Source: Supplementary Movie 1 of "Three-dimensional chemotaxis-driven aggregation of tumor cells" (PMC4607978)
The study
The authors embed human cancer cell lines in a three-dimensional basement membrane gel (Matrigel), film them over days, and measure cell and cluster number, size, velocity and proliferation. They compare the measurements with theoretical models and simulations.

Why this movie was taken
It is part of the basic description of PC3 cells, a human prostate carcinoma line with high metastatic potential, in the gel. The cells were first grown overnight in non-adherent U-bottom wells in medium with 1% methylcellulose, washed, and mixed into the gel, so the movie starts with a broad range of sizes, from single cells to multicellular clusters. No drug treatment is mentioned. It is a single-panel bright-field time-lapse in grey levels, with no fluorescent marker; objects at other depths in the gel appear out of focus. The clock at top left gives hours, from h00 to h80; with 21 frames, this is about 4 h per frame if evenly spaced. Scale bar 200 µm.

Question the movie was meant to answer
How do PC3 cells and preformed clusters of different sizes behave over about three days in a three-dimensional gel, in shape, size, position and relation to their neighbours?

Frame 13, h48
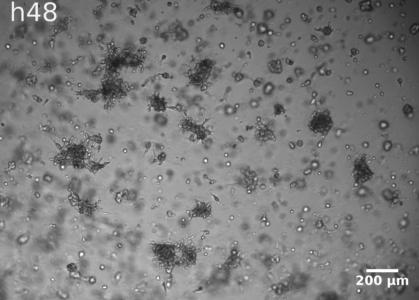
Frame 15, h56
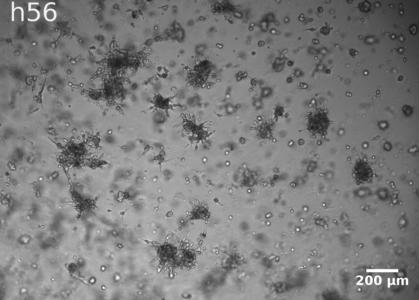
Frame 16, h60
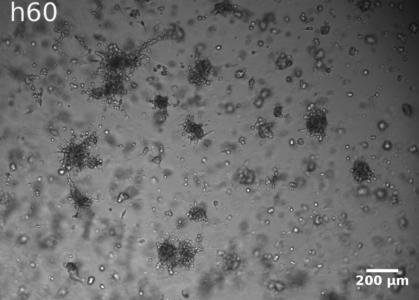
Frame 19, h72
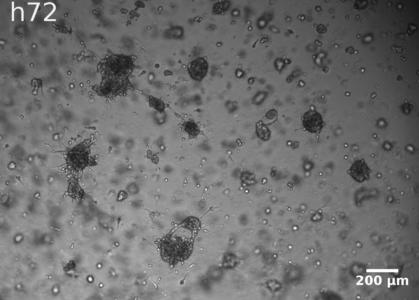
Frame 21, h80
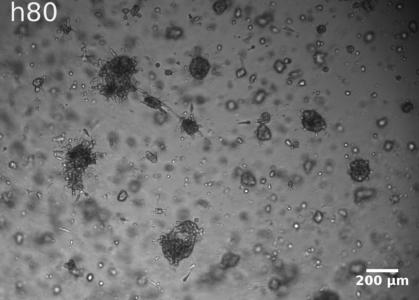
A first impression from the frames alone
Near-synchronous loss of bristles, reaching groups of only a few cells. Seen: the star-shaped cluster loses its long arms between h56 and h60. A small irregular group between the left and low assemblies becomes a sharp, smooth-rimmed body over about h56 to h64. The upper-centre, right-hand and other clusters smooth by about h68. Objects of very different size and history change within about 12 h, so slow compaction by each cluster's own tension is a poor explanation. Overall brightness drops between h56 and h60, so a handling event is likely. Inference: medium renewal, temperature change or gel softening may have shifted cells from matrix grip to mutual cohesion. If so, a state that looks invasive is quickly reversible.

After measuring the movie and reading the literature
Spiky cancer clusters smooth together, perhaps after feeding
In one filmed field, 10 of 11 tracked prostate cancer clusters became rounder from about 60 hours on, starting at the film's only lighting jump, which may mark a medium change; fresh medium is already reported to partly reverse spikiness in these cells.

What could not be tested comes first: no feeding record, replicate field, sham control or z-stack exists for this movie, and the other four have one frame a day. The timing of the shape change can be measured; its cause can only be inferred.

PC3 clusters in Matrigel start smooth, become bristly from about h24-32, and are at their spikiest around h52-56. The first reader saw spikes vanish from unconnected clusters at nearly the same time. In crops the star loses its arms after h56, and the upper-centre, right-lower, right-hand and a few-cell group become rimmed bodies over the next 4-20 h. Of 11 tracked clusters, 10 are rounder after the h56/h60 boundary; of six outside the large assemblies, six are. The gain is large in five, modest in four and near nil in two. An unselected count of every dark object turns upward at the same point (median circularity 0.356 to 0.505 by h76). Independent time shifts of the histories rarely give such agreement in circularity (p=0.0017; 0.014 for the isolated six), but solidity is marginal in subsets and bristle fraction is not significant. Synchrony is loose: change points run from h48 to h72, two left assemblies stay partly spiky, and the star re-spikes.

Brightness falls about 14% at the same boundary. Sharpness is unchanged, there is no stage jump, and blur or contrast changes do not reproduce the effect, so a field-wide imaging artefact is excluded. The lighting step is the only one in 80 h, is uneven, and resets a slowly drifting left-right gradient. I read this as a drying meniscus refilled. Methods mention daily replacement, but no steps occur near h24, h48 or h72, and the illumination does not fully return to its starting state, so lamp, lid or intrinsic maturation remain open.

The source paper prints this field at 0, 40 and 80 h and describes rounding after merging, not a common turn in unmerged clusters. The nearest precedent, PMC2862707, states that stellate transformation of PC-3 and PC-3M in Matrigel could be 'even partially reverted upon feeding fresh medium'. What remains as new is a rough time course and count from one event.

Supported: a spiky, invasive-looking shape can be lost within hours to a day in this field. Not tested: gel softening, integrins, a grip-to-cohesion switch, or washing out of the proposed attractant. Filming sham handling, fresh and conditioned medium side by side would decide.

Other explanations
1. Intrinsic maturation (about 25%): clusters round up by their own tension, which the paper describes after merging ('reshaping ... into a new cluster of round shape'). For: bristling also began at a similar time in many clusters (h24-32), so a shared clock since seeding could give shared smoothing; individual change points spread over h48-72; the low assembly rounds after fusion. Against: isolated clusters smooth too (6/6) and the group turn coincides with the lighting step.

2. Handling without medium change (temperature, CO2, lid, lamp) (about 10%). For: explains the step and its incomplete return to h0 values. Against: a brief dip should recover, but most clusters stay smooth to h80; a lamp change alone should not affect cells.

3. Focus, contrast or threshold artefact (under 5%). Against; arms vanish while bodies stay sharp. Depth change of single clusters not excluded.

4. Toxicity or death (under 3%). Against: sharp rims, continued merging and bridging, some re-spiking.

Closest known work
Nearest: PMC2862707 (opened). PC-3 and PC-3M round spheroids in Matrigel turn stellate at days 10-13 and 6-8; onset depends on cell density; 'temporarily delayed and even partially reverted upon feeding fresh medium', then progresses. Same cells, gel, direction and suspected trigger. Differs: one sentence, no time course or counts in the parts read; clusters from single cells, later days, medium every second day. Left as new here: only a rough time course and count (10 of 11 rounder, over about 4-16 h, in preformed clusters on day 3), with the feeding itself inferred.

PMC4014501 (opened): PC-3 spontaneous invasive conversion as a drug-screen model; differs in not testing medium renewal. Its LPAR1/3 antagonist did not block mesenchymal processes, which does not favour a simple LPA account. It cites Harma 2012 (PMC3330266; LPA and S1P block invasion in 3D), which could not be opened: a lead only.

PMC13768457 (opened): MDA-MB-231 protrusions retract and merge over about 20 h, aggregates compact before invasion; other cells, local and not synchronous.

PMC2364090 (not opened, abstract opening only): PC-3 morphology in Matrigel.

PMC4607978: source paper, opened.

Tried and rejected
Ring-texture bristle measure: contaminated by out-of-focus beads. Single-threshold contours: noisy, replaced by 8-setting averages. Bristle fraction fails the synchrony null (p=0.23; 0.058 and 0.070 in subsets); solidity is marginal in the subsets (0.057, 0.083). Inter-frame correlation dips at the step (0.81 to 0.76) then rises as before: no sudden arrest of motion can be claimed. Full return of illumination to its h0 shape: tested, not found. Feeding steps near h24, h48, h72: looked for, none. Other movies: brightness jumps between most days prevent dating of feeding. Searches for a serum-lipid mechanism gave no openly readable direct test.

